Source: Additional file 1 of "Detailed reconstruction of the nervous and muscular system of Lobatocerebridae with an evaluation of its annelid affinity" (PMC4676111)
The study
The authors describe a new species of microscopic, thread-like marine worm, Lobatocerebrum riegeri, which lives between sand grains. They collected it from coral sand at about 9 m depth off Eilat, Israel, and map its muscles, nerves and glands using antibody staining with confocal microscopy, electron microscopy and observation of live animals.

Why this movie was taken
It is the live-animal record accompanying the anatomy. It joins several clips of living adults, wild-caught and unstained, seen by transmitted light in a dish or in seawater under a coverslip; weak magnesium chloride could be added later to relax the animal. Some clips are meant to show motility, others close details such as the brain and pharynx. There are no fluorescent markers; the green tone is not a label. Magnification changes between clips. Frame interval, playback speed and scale are not stated, and many frames are repeats.

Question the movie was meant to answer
How does the living worm move, do different parts of the body move differently, and what anatomy can be seen inside it?

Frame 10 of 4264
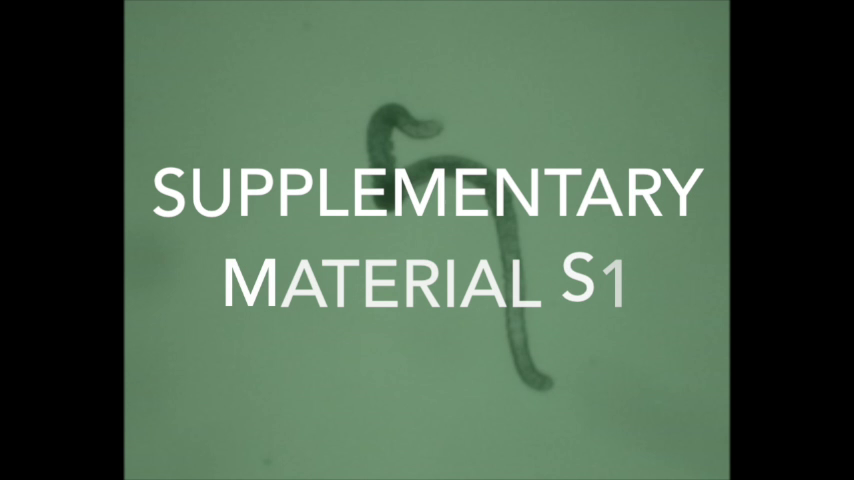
Lobatocerebrum riegeri is a thread-like worm without limbs or visible segments that lives in the water-filled gaps between sand grains. From other work on the genus, a ciliated, gland-rich epidermis covers the body and drives gliding, while mucus and adhesive glands probably help it hold to grains. Beneath lie longitudinal muscles, which shorten or bend the trunk, and thinner transverse or ring-like fibres, which can oppose them. A large lobed brain fills much of the head and connects to ventral nerve cords, with the mouth, pharynx and a straight gut behind it. The clips test how cilia and muscle share the work of movement, whether regions act independently, and which organs show through the living body wall.

Here the worm is strongly bent along one half, which hooks and doubles back, while the other half stays nearly straight up to a small curl at its tip. That fits longitudinal muscles being shortened on one side in one region and less active elsewhere, so bending appears to be controlled locally. The hooked part is thicker and darker, probably from contraction packing tissue and glands together, although overlap also adds density. The inner edge looks puckered, as expected on a compressed side. I cannot yet tell head from tail, and one frame cannot show whether the worm is moving.

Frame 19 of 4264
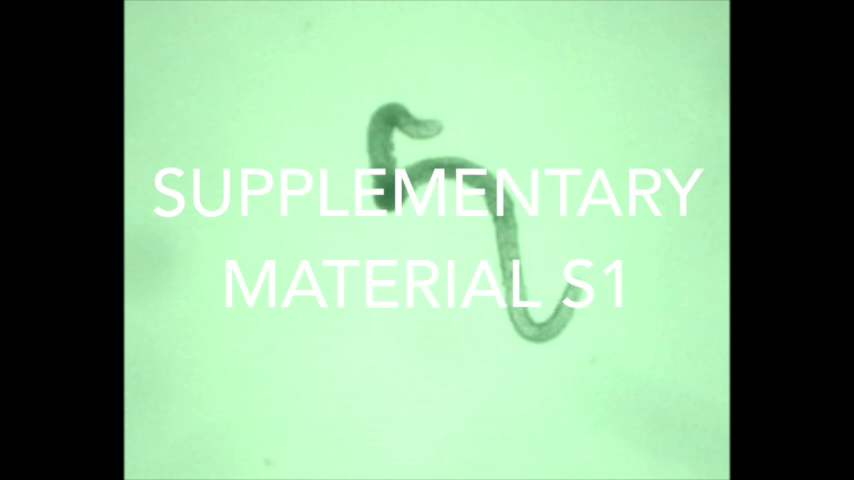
The worm is bending one region of its body while holding another still, the first direct evidence here that its regions can act separately. The straighter half has curled into a broad J, with its free end swung up and back toward the trunk, while the hooked half keeps almost exactly the same posture and position. Drifting water would be expected to shift the whole animal, so this is more likely active bending: longitudinal muscles shortening along the inside of the new curve while those on the outside lengthen. The bending half keeps about the same width and length, which favours one-sided contraction over overall shortening.

The stationary hook may be held by muscle tone or stuck down by adhesive secretions, giving the free end an anchor to swing from. The moving end could be a searching head, but the title partly hides its tip. Most of the swing came early, though without a known frame interval its true speed is uncertain.

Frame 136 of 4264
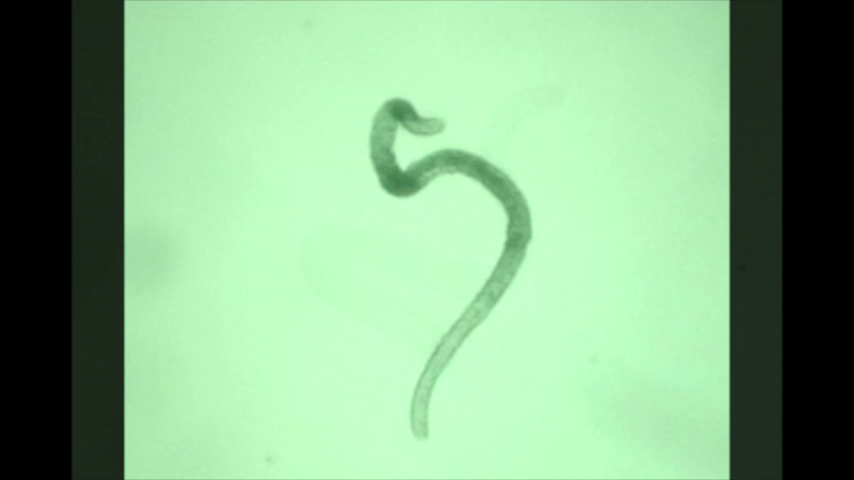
The worm is sweeping its slender free end from one side to the other, so longitudinal muscles on opposite sides of this region must be taking turns. The J first uncurls and the end reaches outward, then its tip hooks the opposite way. That bend next appears progressively farther from the tip, ending near mid-body as the end swings across and straightens. This suggests contraction passing trunkward along one side, probably coordinated by the ventral nerve cords, while the opposite side relaxes.

The authors' caption calls this exploring behaviour, which strengthens the idea that the free end is the head, though no brain or mouth is resolved. The thicker rear still keeps its hook almost unchanged, so it could serve as an anchor, by muscle tone or adhesion. Cilia alone would not easily explain such reversing curvature, although their beating is too fine to judge here. The worm has searched without travelling; the faint second outline is the next clip fading in.

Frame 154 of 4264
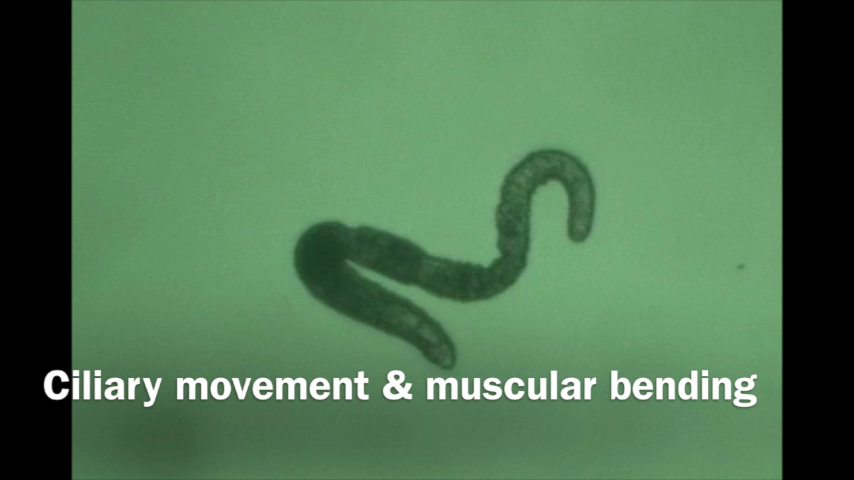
The worm in this new clip, which may be another individual, is again bending one end while holding the rest still. Its slender free end starts in an open arch and tightens into a hook, with the tip turned back alongside the trunk and the arch drawn slightly inward. Longitudinal muscles on the inner side are probably shortening there. The sharp fold and opposite end stay put, repeating the regional control seen earlier, and most of the tightening is over before the last few frames.

The trunk outline is wrinkled and stepped between the fold and the slender end, as expected if contracted longitudinal muscle makes the soft epidermis buckle. Clear patches near the opposite tip could be gland contents, vacuoles or gut space, so they do not settle which end is the head.

The authors' caption adds ciliary movement, but the worm has not yet glided and no beating cilia are resolved, so only muscular bending is evident so far.

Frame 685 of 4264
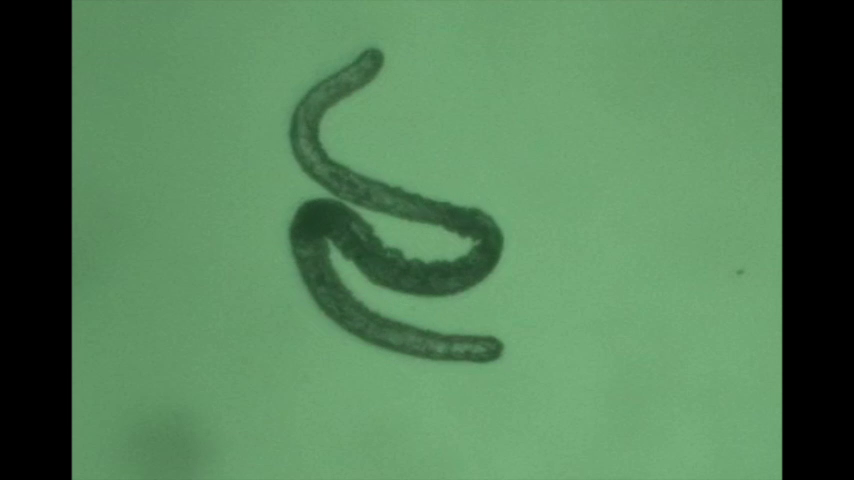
The worm first shortens, then extends to well over its starting length, while still bending its two ends separately. The slender end draws in as its hook opens and swings across, folds back over the trunk, then reaches outward, curling its tip first one way and then the other. Later the opposite end, nearly still at first, also lengthens, narrows and curves outward, so it is not a permanently fixed anchor as I suggested for the first clip; the sharp fold stays nearly in place and may be the holding point.

Longitudinal muscles are probably contracting and then relaxing, with transverse fibres or elastic tissue helping to thin the body. Magnification is unchanged, and the trunk becomes slimmer and paler, as expected if a roughly constant volume is redistributed. Wrinkles deepen along the inside of the middle bend, consistent with compressed epidermis there.

Ciliary traction could help draw out the ends, but beating is unresolved and the worm has not clearly glided away.

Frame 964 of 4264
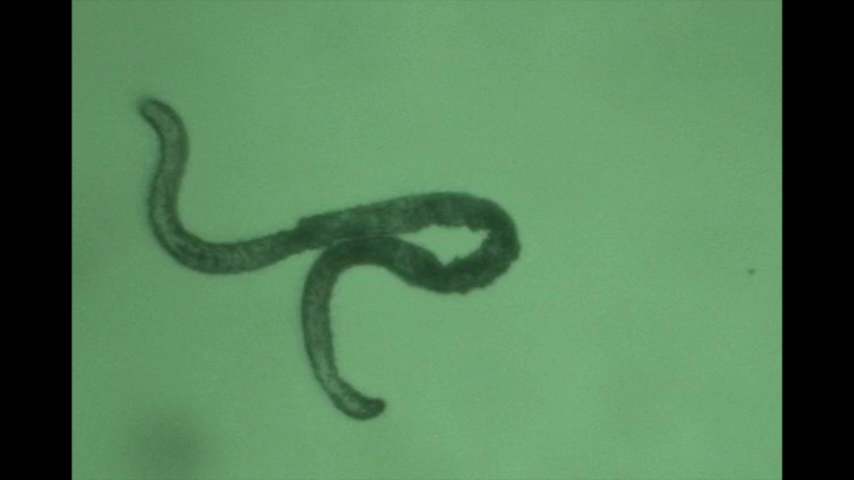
The worm is pushing or drawing its slender end outward while the trunk behind follows, so exploring is beginning to shade into travel. That end still swings and curls both ways, but it reaches farthest at frame 917 and then bends back inward. An abrupt shoulder marks where it meets the thicker trunk. The shoulder moves outward with the slender end while staying about the same distance from its tip, so the advance is not just stretching of that end. Trunk tissue is probably passing around the nearly stationary outer loop, although lengthening of contracted trunk could contribute.

The shoulder may be a border between relaxed and strongly shortened longitudinal muscle, with body wall bunched behind it. Meanwhile the opposite end swings inward and hooks its tip, and the sharp, dark fold opens into a paler arch, so it was not the fixed holding point I proposed. Ciliary traction could pull the front forward, but muscle remains an alternative because beating is unresolved.

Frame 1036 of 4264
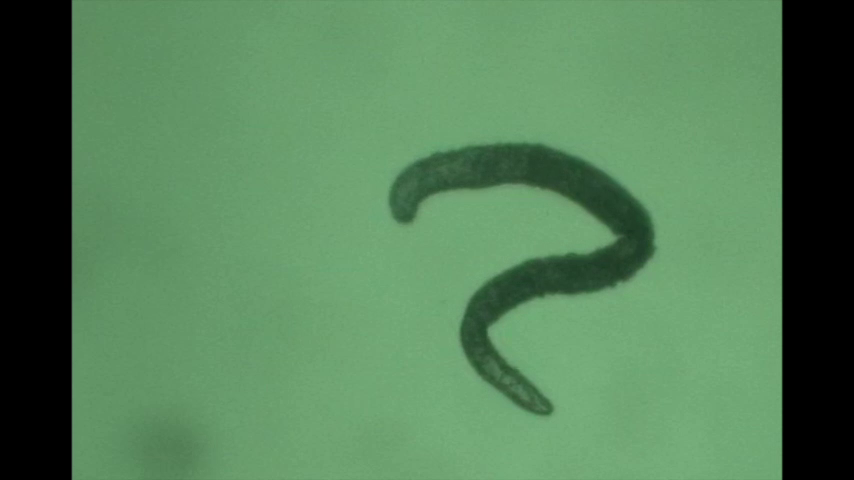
The worm pulls in its slender end, slowly at first and then abruptly, and the authors' caption, "Rostral contraction", supports that end being the head. From about frame 977 to 1001 the stretch from head tip to outer bend shortens gently. Most of the loss then comes by 1025, and by 1033 that stretch is about two-fifths shorter. It straightens, becomes thicker and darker, then bends inward by frame 1036. Longitudinal muscles all around this region are probably contracting together, rather than on one side as in searching, packing a similar volume into less length. Cilia could not readily explain such thickening. The outer bend stays put and the tail side loses only about a tenth of its length, so the trunk behind may anchor the withdrawal. It could be protective, but no trigger is visible.

During the slow phase the shoulder moves back along the trunk and smooths out, as a border of contraction would if the slender front were joining the shortened trunk. Meanwhile the opposite, presumably tail, end curls, then more slowly opens into a straight taper, so the two ends remain separately controlled. The initial whole-body displacement is recentring of the dish, because a speck in the water moves with the worm; it is not gliding.

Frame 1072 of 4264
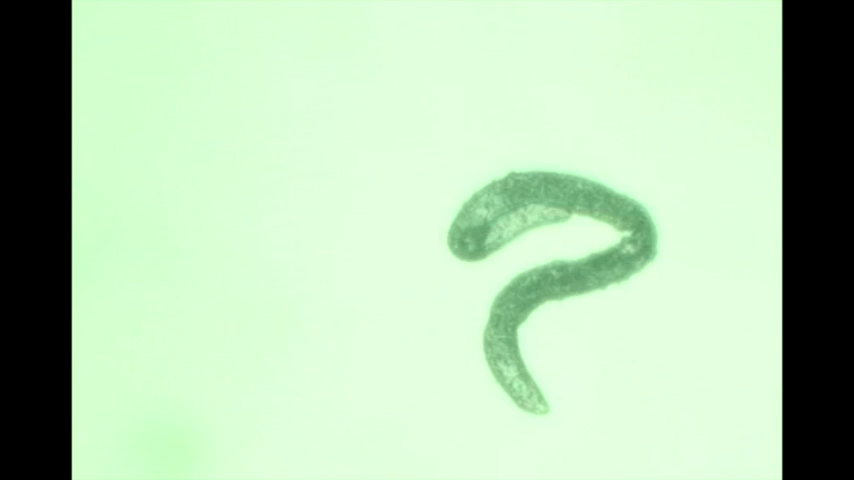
The worm turns its head end back on itself and then slides it along its own trunk, so the withdrawal passes into renewed searching. The short hook closes into a tight hairpin by frame 1054, probably as longitudinal muscles on the inner side contract. The head then reaches along the inside of the trunk and becomes longer and more tapered by frame 1072. The hairpin shifts only a little trunkward, so tissue rolling around the bend probably accounts for some of this advance and re-extension of the contracted head for the rest. Cilia gripping the trunk's mucus-coated surface could help, but their beating is unresolved.

The outer loop stays put throughout, again serving as a base, while the tail bends slightly. The illumination brightens strongly, so the paler body does not show relaxation; it does reveal a speckled interior, probably glands and other inclusions, but no distinct brain or pharynx.

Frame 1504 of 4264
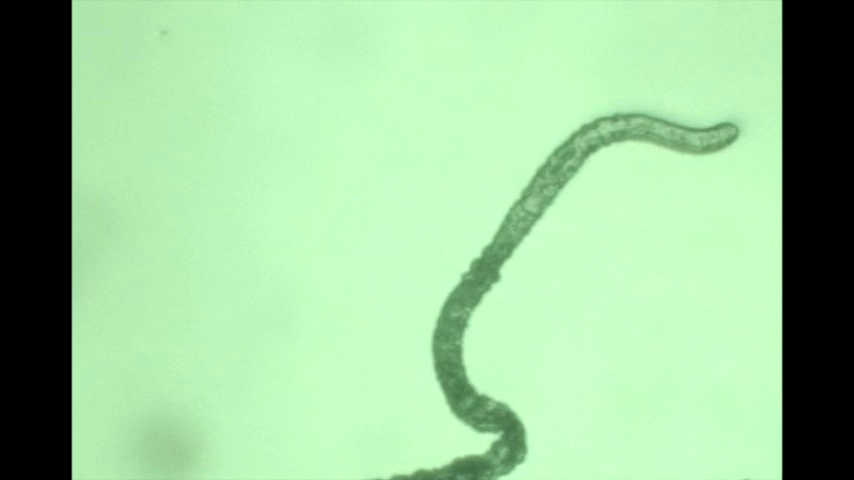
The worm withdraws its head a second time before it re-extends. The reflexed head first reaches along the inside of the trunk until its tip lies near the outer bend, around frame 1089. The front then shortens, and when it unfolds at frame 1153 it is stubby, with about a third of its head-to-bend length lost. Longitudinal muscles all around the front are probably contracting again.

Lengthening then starts at the head and spreads trunkward. The head-to-bend stretch begins to grow after about frame 1177, nearly doubles by 1257 and soon carries the head out of the field, while slimming passes back almost to the outer bend by frame 1360. Longitudinal muscles are probably relaxing progressively, with transverse fibres or elastic recoil helping to squeeze the body thin. The bend barely moves up to then, so the worm reaches from a held base; the later displacement of the whole body is probably recentring. The tail keeps its own schedule: it goes on shortening until about frame 1225, when the head is already lengthening, then draws out by about a third and turns its tip outward.

A wrinkled collar now separates the slender, smoother front from a bumpy, denser trunk, supporting a border between relaxed and contracted muscle, with slack epidermis buckling behind it. The extended head resumes searching, bending sideways and curving its tip. Its interior is granular, but no brain or pharynx is distinct, and ciliary traction remains untested.

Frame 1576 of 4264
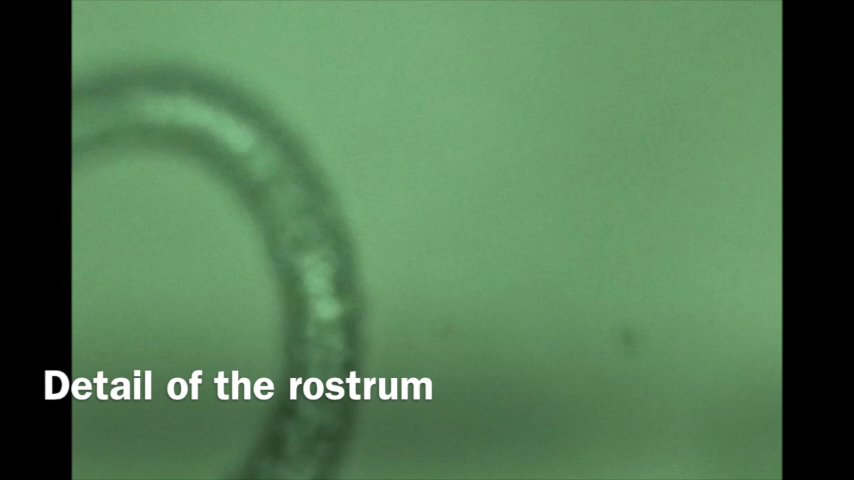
The worm sweeps its extended head across to the opposite side while the contracted trunk behind it stays in place. By frame 1540 the tip has hooked over, then the head unhooks, reaches out of the field and bends back by frame 1564. Longitudinal muscles on opposite sides of the slender front are probably taking turns again. The wrinkled collar keeps its position from frame 1516 onward, so the trunkward re-extension I described has paused there. Muscle tone behind it may hold the trunk as a stiff base. Distance from collar to tip changes little while both are visible, so the reach may be mostly straightening; the early displacement of the whole animal fits recentring.

A closer clip now opens on what the caption calls the rostrum, the part of the head in front of the mouth. Smoothly bent tissue surrounds a brighter, patchy core, perhaps glands or other inclusions, but poor focus may exaggerate the division. Brain, pharynx and cilia remain unresolved.

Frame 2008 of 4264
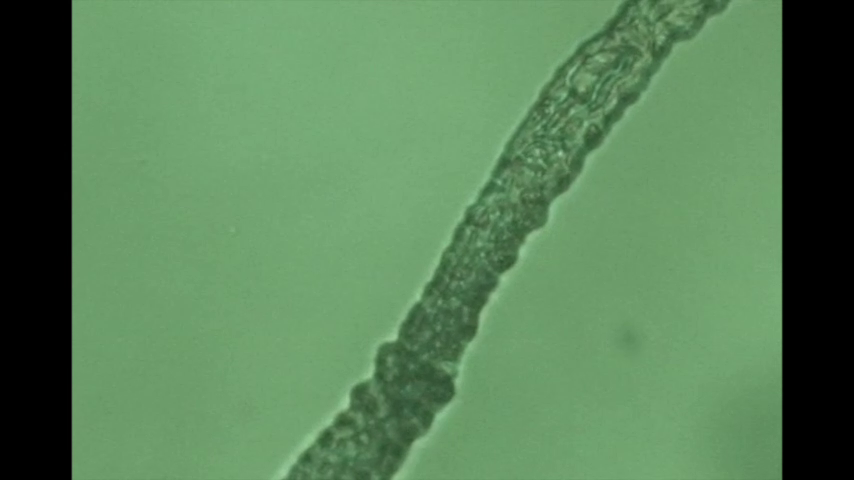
The worm keeps probing with its rostrum, and at this magnification both the folding of its body wall and its probable mouth become visible. The head end swings from one side to the other several times, forming a shallow S by frame 1792 as its tip curves against the main bend, so longitudinal muscles probably contract on opposite sides at neighbouring levels. Wrinkles crowd the concave side of that bend while the convex side is smooth, strengthening the idea that compressed epidermis buckles.

The head then straightens and reaches out of the field, bringing a dark, lengthwise slit into view behind the rostrum. Pale, wavy strands run beside and behind it, and the authors' caption at this moment, "Mouth opening", makes the slit probably the mouth. The strands could be the folded lining of mouth and pharynx, or gland necks and muscle or nerve bundles slackened by shortening. Behind them come a few arched lines and then denser granular trunk tissue. No swallowing or clear gape can be followed, because focus changes the slit's outline.

A dark, bulging collar enters view farther back from about frame 1873. It probably marks strongly shortened trunk next to a more extended front, since scalloping continues into both. The bright core of the opening frames was largely a focus effect; brain and cilia remain unresolved.

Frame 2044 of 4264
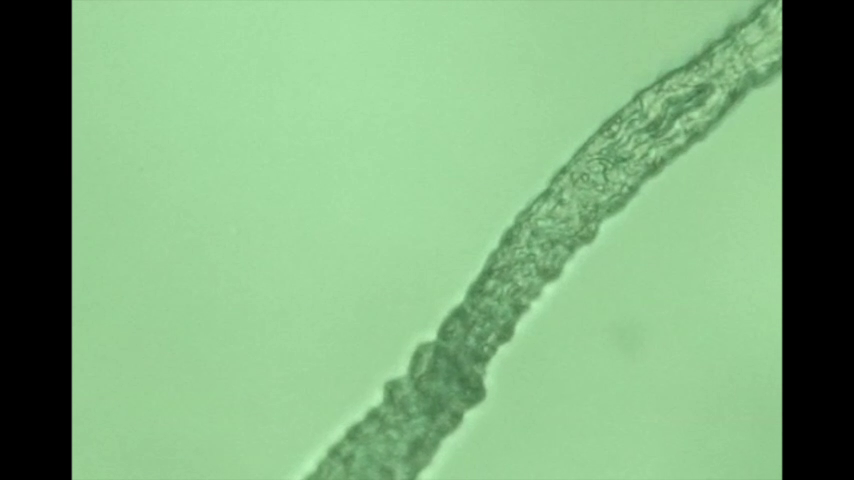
The worm is making another rostral swing, bending the front of its body without extending it further. The head end changes little at first, then turns quickly to one side between frames 2026 and 2032; the curve is afterwards held while easing slightly and spreading toward the trunk. The distance from collar to the pale strands stays nearly constant, so longitudinal muscles are probably contracting on the inner side as the opposite side gives way. The collar keeps its bulging, folded form but shifts gradually sideways, so the trunk behind is a fairly steady support, not a rigidly fixed one.

The probable mouth bends with the body as a unit. It looks like a wide oval outline near frame 2025 and a narrow dark slit with pale margins by 2033; it may have closed, but the focal level could also have changed, so I do not count this as a gape. A small group of arched lines persists between it and the denser granular tissue, so it is probably real structure, perhaps the pharynx wall or the start of the gut, although looping gland necks are possible. No brain outline can be traced. Brighter illumination explains much of the paler tissue, so I do not read it as relaxation.

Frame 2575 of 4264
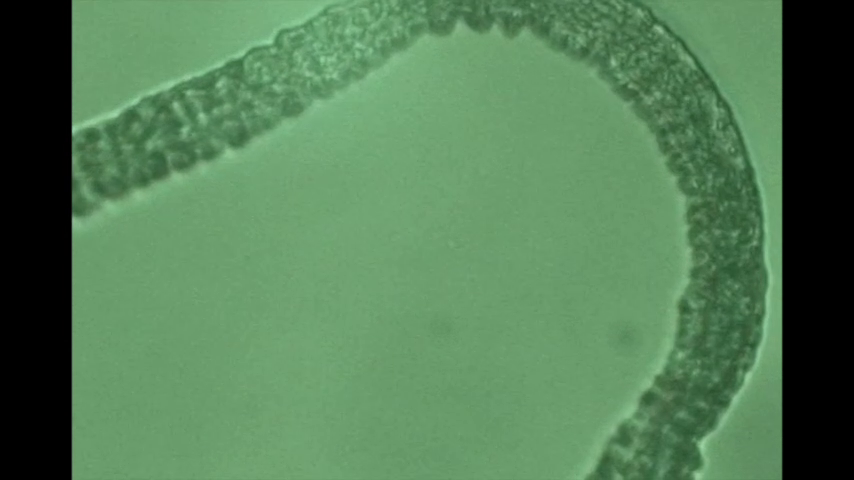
The worm goes on swinging and hooking its head, and the parts of the front can now be ordered from the tip. The rounded, smooth rostrum curls over at frame 2398, followed by denser granular tissue, a beaded stretch crossed by pale bands, and then the dark mouth slit among wavy strands. The rostrum therefore ends in front of the beaded stretch, and the mouth lies well behind the tip.

The authors' caption "Lobular brain" appears while the beaded, pale-banded stretch just in front of the mouth is in view, so that is the likeliest place for the brain. A paler, rounded patch lies there at frames 2289 and 2433, but I cannot trace separate lobes. The beads are shallower when the head is stretched at frame 2309 and deeper at frame 2398, supporting epidermal folding by longitudinal muscle rather than segmentation.

By frame 2545 the worm shows its hooked rostrum and, continuous with it, a broad arch of trunk. The arch remains in view to frame 2575, its outer side taut and smooth and its inner side regularly scalloped, so the same bending mechanics apply behind the head. The caption here, "Glandular, ciliated epidermis", fits the speckled, lumpy skin, but individual cilia are not resolved at this magnification.

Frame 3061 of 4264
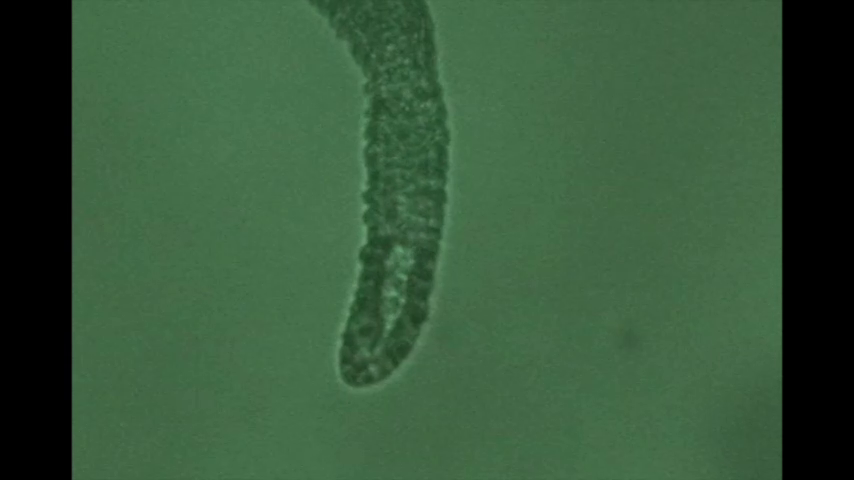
The worm reaches and hooks its head several more times before the view passes back along the trunk to the tail. The mouth slit shows again behind the stretched rostrum around frame 2689, and at 2818 the smooth rostrum hooks over with scallops crowding the concave side behind it, again fitting one-sided longitudinal contraction. A collar between slimmer front and thicker trunk recurs.

The authors then caption "Movements of the trunk". Between frames 2953 and 2977 the arched trunk flattens and shifts sideways while a dark particle beside it stays almost still, so this is the worm's own bending; its surface marks show no clear slide along the body axis. At other moments, such as frame 2737, tissue streaks along the axis, and gliding, fast shortening or stage movement could each explain that.

By frame 3009 a blunt end is in view, and at 3061 it encloses a pale, elongated space between thick, dark, lumpy walls. The caption "Posterior body part & hindgut" identifies it as the tail, with the pale space probably hindgut lumen bordered by gut lining and gland-rich epidermis; no anus is resolved. Gut space is therefore a stronger candidate for the clear patches I noted near the tail earlier. Because different regions pass through view, their changing width and density cannot generally be read as contraction or relaxation.

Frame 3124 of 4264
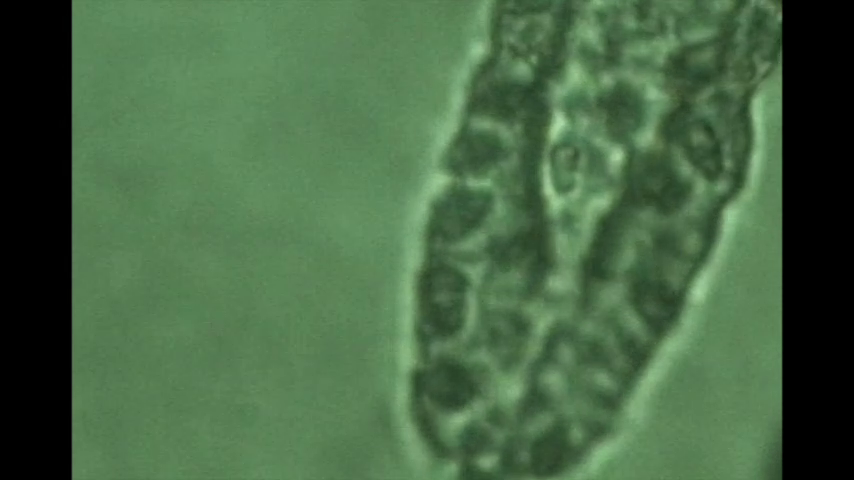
The tail's internal organisation is now visible: a gut channel narrows toward the rear inside a wall packed with large, rounded cells. The authors' caption, "Posterior tip, hindgut & anus", supports my reading of the pale space as hindgut. As focus passes from the granular surface at frame 3082 into the interior, two dark borders, probably gut lining, converge into a funnel by frame 3113. A faint pale track continues toward the tip and may lead to the anus, but I cannot trace an opening.

Along both flanks, the dark bodies separated by pale partitions are probably epidermal gland cells, so the lumpy walls seen earlier are at least partly individual cells rather than folds. Such glands could supply mucus or adhesive to hold the tail to sand grains.

An oval body in the funnel by frame 3113 could be food, waste or a vacuole. It stays near the same level to frame 3124, so no gut transport is evident. The tip's shifting position cannot be separated from stage movement.

